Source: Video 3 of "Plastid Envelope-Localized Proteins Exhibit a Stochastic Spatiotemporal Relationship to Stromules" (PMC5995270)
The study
The authors use stable transgenic Arabidopsis thaliana in which a sugar-phosphate transporter of the inner plastid envelope, fused to mEosFP, forms discrete patches. They use the patches as position markers on the main plastid body and on stromules, the thin stroma-filled tubules that plastids sporadically form.

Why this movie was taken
It is a confocal time-lapse of living cells, the basis for a figure panel following patches over time. Green is stroma-targeted tpFNR-EGFP; red is the transporter-mEosFP fusion after photo-conversion with violet-blue light; blue is chlorophyll autofluorescence (false colour). Chloroplast bodies look blue-green; overlap of green and red looks yellow-orange. The fusion is TPT1-mEosFP or GPT1-mEosFP; which one is not stated for this movie. Single panel; tissue, treatment, frame interval and scale are not given.

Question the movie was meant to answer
Where are the protein patches relative to the plastid body and stromules, and does this stay the same or change over time?

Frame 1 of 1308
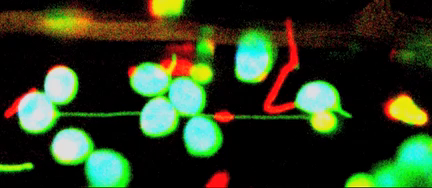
These living Arabidopsis cells contain chloroplasts bounded by a double envelope, whose inner membrane carries transporters exchanging sugar phosphates, and probably other phosphorylated metabolites, for phosphate with the cytosol. Plastids sporadically draw this envelope out into stromules, usually along cytoskeletal tracks and the ER in other work. Here tpFNR-EGFP fills the stroma, chlorophyll marks the thylakoid-packed body, and photo-converted transporter-mEosFP marks patches of inner envelope, so the movie can test whether patches keep their place as plastids change shape.

At the start, the transporter is already unevenly distributed. Several chloroplasts carry a patch as a cap on one side of the rim, while most of their outline shows mainly stroma. Thin EGFP-filled stromules run between chloroplast clusters without chlorophyll, as expected if thylakoids stay in the body; alignment alone does not show that they join plastids. A compact patch sits along one of these threads, so patches are not confined to the body. A long, kinked tubule reaching a chloroplast is rich in fusion protein but shows little stroma, perhaps a narrow envelope extension holding too little EGFP to detect. Rounded bodies with both labels but no obvious chlorophyll may be stromule swellings or small plastids. Any movement remains to be seen.

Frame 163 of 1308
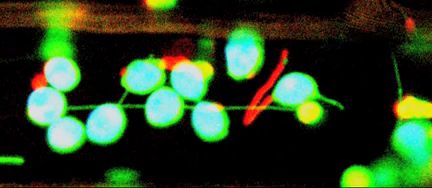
A chloroplast at lower left sends out a new stromule while most transporter patches stay with their original neighbours. It first draws to a point, then moves up toward the long stromule, and an EGFP-filled stromule shoots from its pointed end across the long stromule and past the outer chloroplast of the central cluster. The tip reaches well beyond that chloroplast, then withdraws to its far edge by the end, so the stromule crosses or passes behind these plastids rather than visibly joining them. Fast extension from a pointed base suggests pulling along a track, probably a microtubule or the ER. The upper-left chloroplast puts out a beak that becomes a short stromule and is gone again by the end. Another thin tubule appears beside the bright plastid at far right and persists.

The transporter-rich tubule stays against the same chloroplast while its free arm swings and folds into a narrow V. The free arm keeps a small stroma-filled, transporter-poor bead along it, so the transporter coat is interrupted there. At far left, a rod-like patch-bearing extension becomes compact and rounded. The patch on the long stromule now sits at the edge of an adjoining chloroplast and looks smaller; partial overlap by that body could explain this without transporter loss.

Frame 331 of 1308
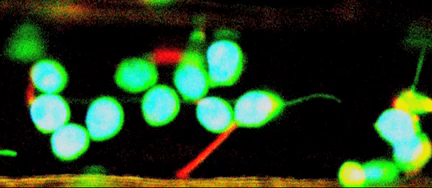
The chloroplast with the transporter-rich tubule moves left until it abuts its neighbour, while the tip of its opposite stromule stays nearly in place. That stromule therefore lengthens and thins as its base tapers, probably drawn out between the body and an anchored tip; in other work stromules extend along microtubules and actin provides anchor points (PMC5815851). The tubule's bend swings to the cell edge, and its free arm proves to be a transporter-rich rod joined to the bend by a thin, stroma-filled strand that carries little transporter. The stretch is taken up in this transporter-poor strand while the patches on both sides stay whole. Rod and strand then vanish abruptly, leaving one straight arm joined to the same chloroplast and, briefly, a separate transporter-rich blob at the cell edge. The tubule may have broken at the strand, or the loop may have left the focal plane.

The rounded, dual-labelled body at the end of the long stromule is overrun by this chloroplast and reappears on its other side, beside the opposite stromule's base. A small plastid overlapped by the chloroplast fits this, though a bulge carried round by rotation remains possible.

The stromule that reached past the central cluster shortens to a stub on its parent and vanishes, so it had not fused there. The long stromule dims later, together with a focus shift, so its retraction is not shown.

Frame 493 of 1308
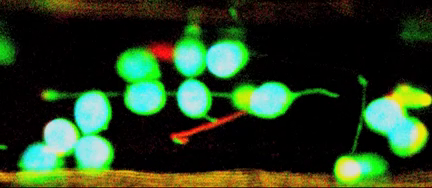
Drifting chloroplasts uncover which stromules belong to which plastids. The left cluster rolls down toward the cell edge, yet the long stromule stays almost still and now ends in a swollen, free tip holding stroma and transporter. Its neighbours there were only touching it. It now leads right, to the dual-labelled body, which comes out on the other side of the tubule-bearing chloroplast as that chloroplast moves away to the right. Remaining in line with the long stromule while the chloroplast slides over it makes the body more likely a small plastid or stromule swelling than part of that chloroplast.

The transporter-rich tubule leaves the cell edge, shortens, and curls into a hook while its base stays beside the body. A stroma-filled bead with little transporter now caps it, supporting an envelope extension, probably recoiling after losing an anchor. The transporter-rich rod that lay beyond does not reappear, which favours its loss from this tubule, although breakage itself was not seen.

The far-right stromule swings clear of the bright plastid and runs to the lower patch-bearing one, its likelier parent. Its upper arm then disappears down to a bulbous kink, by retraction or loss of focus.

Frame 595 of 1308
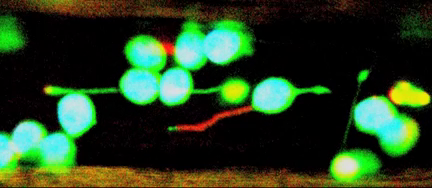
The dual-labelled body now parts from the chloroplast it overlapped, leaving a clear gap, while staying in line with the long stromule. It is therefore a separate, small, chlorophyll-poor plastid or a stromule swelling. The long stromule keeps its transporter-marked tip nearly in place as chloroplasts slide past, and its dimming and recovery fit a focus change rather than retraction.

The transporter-rich tubule unhooks and extends, and its parent chloroplast is drawn to a point at the base, good evidence that they are continuous and under tension. A thin, transporter-poor filament of stroma emerges beyond the transporter-rich shaft, lengthens and bends at its end, so the leading membrane is new or stretched envelope with little transporter rather than the patch moving forward. Later the tubule kinks, shortens and the chloroplast rounds up, probably as the pull slackens, and the tip shortens again. The order stays the same throughout: transporter-filled shaft, then transporter-poor tip.

The middle chloroplast reabsorbs its short protrusion, and the stromule opposite the tubule shortens slightly and swells near its tip.

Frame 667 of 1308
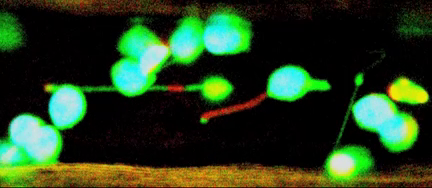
A chloroplast that had been lying over the long stromule moves up to the upper group, exposing a transporter patch partway along the shaft. The stromule now runs unbroken from its marked tip through this patch to the dual-labelled body, which is probably its parent, a small chlorophyll-poor plastid. The patch is probably the one seen earlier, hidden by overlap rather than lost. Its EGFP signal is weak while stroma fills both sides, so the tubule may be narrower there. The parent body drifts toward the stationary tip and the stromule shortens; the patch shifts slightly the same way but stays discrete, between tip and body.

The tubule-bearing chloroplast moves toward the fixed tip of its opposite stromule, which becomes a short, thick stub, reversing the earlier stretching. Its transporter-rich tubule follows, straightening and shortening, yet keeps its stroma-filled tip.

Beyond the far-right kink, a faint hooked arm becomes visible again, favouring earlier focus loss, though regrowth is possible.

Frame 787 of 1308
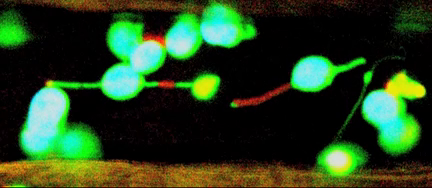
The tubule-bearing chloroplast now sends its stubby opposite stromule out again, as a kinked and then straight, thin process reaching toward the bend of the faint far-right arm. It slackens and shortens, extends again, then partly retracts, so pull is probably engaged and released repeatedly, perhaps along a shared actin or ER track. The body also shifts that way and its transporter-rich tubule trails behind, tip included, so that tip is no longer held fast. Transporter stays in the tubule and does not visibly enter the regrowing stromule, so new envelope extension alone does not redistribute the patch.

The long stromule shortens slightly early on, then holds steady; its shaft patch keeps its place between tip and parent while a chloroplast slides left across the tubule. Both this stromule and the far-right arm dim briefly and return together, strengthening the focus explanation. A transporter-rich rod appears beside the lower-left cluster, then is lost from view as those chloroplasts rearrange; its parent is unclear.

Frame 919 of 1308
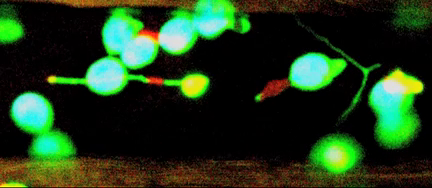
The tubule-bearing chloroplast now lets its transporter-rich tubule shorten to roughly half its length without emptying it into the body. The tip draws in, gradually at first, while the shaft widens into an irregular spindle still full of transporter and capped by its stroma-filled, transporter-poor tip. Slackening tension probably lets the envelope become shorter and wider, so the patch changes shape but keeps its place. The opposite stromule collapses into a broad beak.

The far-right stromule is folded back on itself beyond its bulbous kink, and the bend of this hairpin swings outward past the bright plastid until two limbs run side by side. The bend then withdraws and the limbs close together near the kink, leaving a three-way junction with a short stub while the kink smooths out and the returning limb, faint before, becomes clear toward the upper cell edge. A folded single tubule closing under tension explains this more simply than a new branch. True branching cannot be excluded, since stromules do branch where they follow microtubules or ER tubules (PMC5815851, PMC10726010).

The long stromule's tip stays put as the lower-left chloroplasts move away. Its parent drifts toward the tip with the shaft patch following, so shortening falls mainly between tip and patch, and the patch stays discrete.

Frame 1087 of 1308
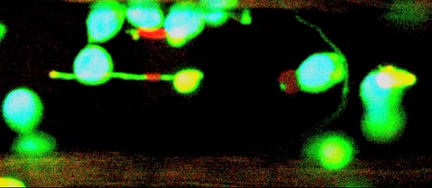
The transporter-rich tubule finishes withdrawing: its spindle evens into a short cylinder, then its tip draws in until it is a broad knob pressed against the chloroplast. Transporter still fills the knob and a stroma-filled bead remains at its outer edge, so near-complete retraction does not visibly spread the patch over the body. The patch has become smaller and dimmer as it shortened, however, so bleaching, folding out of the plane or slow loss into the body remain possible.

In the upper group, a shifting chloroplast uncovers again the thicker transporter-rich bar seen there at the start. It runs from a stroma-filled, transporter-poor tip to a dual-labelled body overlapping the adjoining chloroplast, so this layout is not unique to one plastid, and its parent may be the small body rather than the chloroplast.

At far right, the stub shrinks into the three-way junction and vanishes, leaving one smooth arc along the tubule-bearing chloroplast's edge. Loss of the stub without a separate end supports a single folded stromule being pulled straight, more than a lasting branch.

The long stromule's tip and discrete shaft patch barely move while its parent edges closer, so slight shortening now also falls between patch and parent.

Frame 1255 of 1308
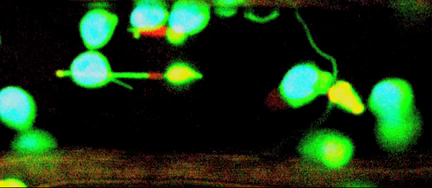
The transporter-rich body at far right now moves as a unit of its own, as expected for another small, chlorophyll-poor plastid or a detached swelling. It shifts across the chloroplast it overlaps, then comes off quickly as one piece and stops against the beak of the tubule-bearing chloroplast. The chloroplast it leaves keeps no visible transporter, so their overlap only imitated a body patch, in line with the body lying clear of any chloroplast at the start. In the upper group, a similar dual-labelled body emerges at the root of the transporter-rich bar, which is covered and then uncovered again by a moving chloroplast.

The tubule-bearing chloroplast's knob abruptly sends out a thin, transporter-rich spike, which soon shortens into a cone and then a dimmer knob. The spike leaves the stroma-filled bead at its side, so it is probably drawn from the patch membrane itself, with too little stroma to detect.

Small EGFP-filled swellings appear along the far-right stromule, perhaps stroma redistributing, before its upper arm becomes wavy.

The long stromule's shaft patch stays discrete and nearly still while tip and parent approach it from both sides, leaving only a short neck between patch and parent. The parent draws to a point on its opposite face, probably under pull. A thin side process appears where a chloroplast overlies the shaft; its origin is unclear.

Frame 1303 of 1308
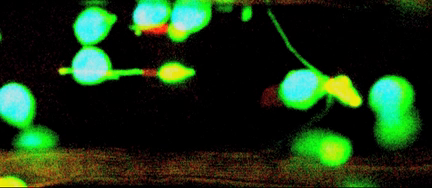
The far-right stromule's upper arm is pulled taut. Its end near the upper cell edge slides toward the upper chloroplast group while the kink moves out along the arm and disappears, leaving a straight tubule. This fits a moving anchor, probably on the cytoskeleton or ER, taking up slack. The arm now lies against the beak of the tubule-bearing chloroplast, whose blunt end narrows toward the dual-labelled body; pulling or shared contact could explain this, but continuity is not shown.

The thin side process on the long stromule shortens and folds almost against the shaft. Near the upper cell edge, a curved EGFP-filled tubule contracts, briefly forks and ends as a small blob, though part may have left focus.

The long stromule's parent and shaft patch shift slightly together toward the tip. The patch stays discrete and about as long as when first exposed, but now nearly adjoins the parent body, so order has been kept while the distance between them has largely closed. The transporter-rich knob stays dim on its chloroplast, while the bar in the upper group remains bright, so I cannot tell bleaching and focus from a real decline in the knob. Across the movie, then, tubules stretch, bend and retract while the clearest patches change shape or drift without visibly spreading.

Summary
Arabidopsis plastids extend, bend and retract stroma-filled stromules while their inner-envelope transporter stays concentrated in patches. From frame 1, patches lie on stromules as well as beside chloroplasts. By 163 a lower-left chloroplast has shot out a stromule past the central cluster, which then retracts without fusing. By 331 one chloroplast's opposite stromule stretches as the body moves away from a nearly fixed tip; by 667 it is a stub, and between 667 and 787 it repeatedly re-extends. The same chloroplast's transporter-rich tubule is stretched between 163 and 331 into patches joined by a transporter-poor strand, and its far patch is then lost from view. By 595 the tubule has drawn its chloroplast to a point and grown a transporter-poor tip. It halves between 787 and 919 and is a knob by 1087.

Drifting chloroplasts expose the long stromule's probable parent, a small chlorophyll-poor plastid, by 595 and its shaft patch by 667. Parent and tip then approach each other, and by 1303 the patch nearly adjoins the parent. At far right, an apparent branch (919) is best read as a hairpin pulled straight by 1087. Between 1087 and 1255, a dual-labelled body leaves the far-right chloroplast. Microtubules, actin or ER probably guide and anchor these movements, as shown elsewhere (PMC5815851, PMC10726010), but none is labelled.

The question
Partly answered. Patches occur on stromule shafts and tips, along most of one tubule, and apparently beside or on plastid bodies. Order along a tubule is stable: the shaft patch stays discrete between tip and parent (667, 1087, 1303), and the tubule's patch stays behind a transporter-poor tip from about 391 to 1087. Position relative to the body is not stable. Between 667 and 1303 the distance from shaft patch to parent falls by about two-thirds and from tip to patch by about one-third, while the patch keeps nearly the same length; if it is the patch seen at frame 1, it began several times farther from the parent. Body patches are less certain, because a small dual-labelled body overlapping a chloroplast can imitate one, as at far right. The tubule patch also loses area and brightness as it retracts, so slow exchange with the body is not excluded. Bleaching, focus changes, the single plane and unknown frame interval prevent measuring it.

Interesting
1. Transporter-rich segments contain little EGFP, even in the broad knob at 1087, and alternate with stroma-filled, transporter-poor ones; a companion movie of a stromule patch shows similar alternation. Narrowness alone is a poor explanation. Layered or flattened envelope, perhaps caused by overexpression, may exclude stroma. The pattern is clear, the cause uncertain. Test with correlative electron microscopy, native-promoter fusions and another stromal marker.

2. Small, dual-labelled bodies lack obvious chlorophyll; one probably bears the long stromule, one lies at the root of a transporter-rich bar in the upper group, and another moves off as one piece. They could be small plastids or detached stromule pieces. I am confident that at least two move independently of the chloroplasts they overlap, not of their identity. Test with three-dimensional imaging, a nucleoid marker, and photobleaching to check continuity.

3. Stretching and new growth appear mostly in transporter-poor membrane: the strand at 259-283 and the tip at 523-589 lengthen while neighbouring patches stay whole. Patches may be stiffer or resist mixing through protein clustering or lipid domains, and tips may be anchored. Anchoring is likely; the patch mechanism is a guess, and a transporter-rich spike near 1111 shows that patch membrane can also be drawn out. Test with microtubule, actin and ER markers, oryzalin and latrunculin, and photobleaching within patches.

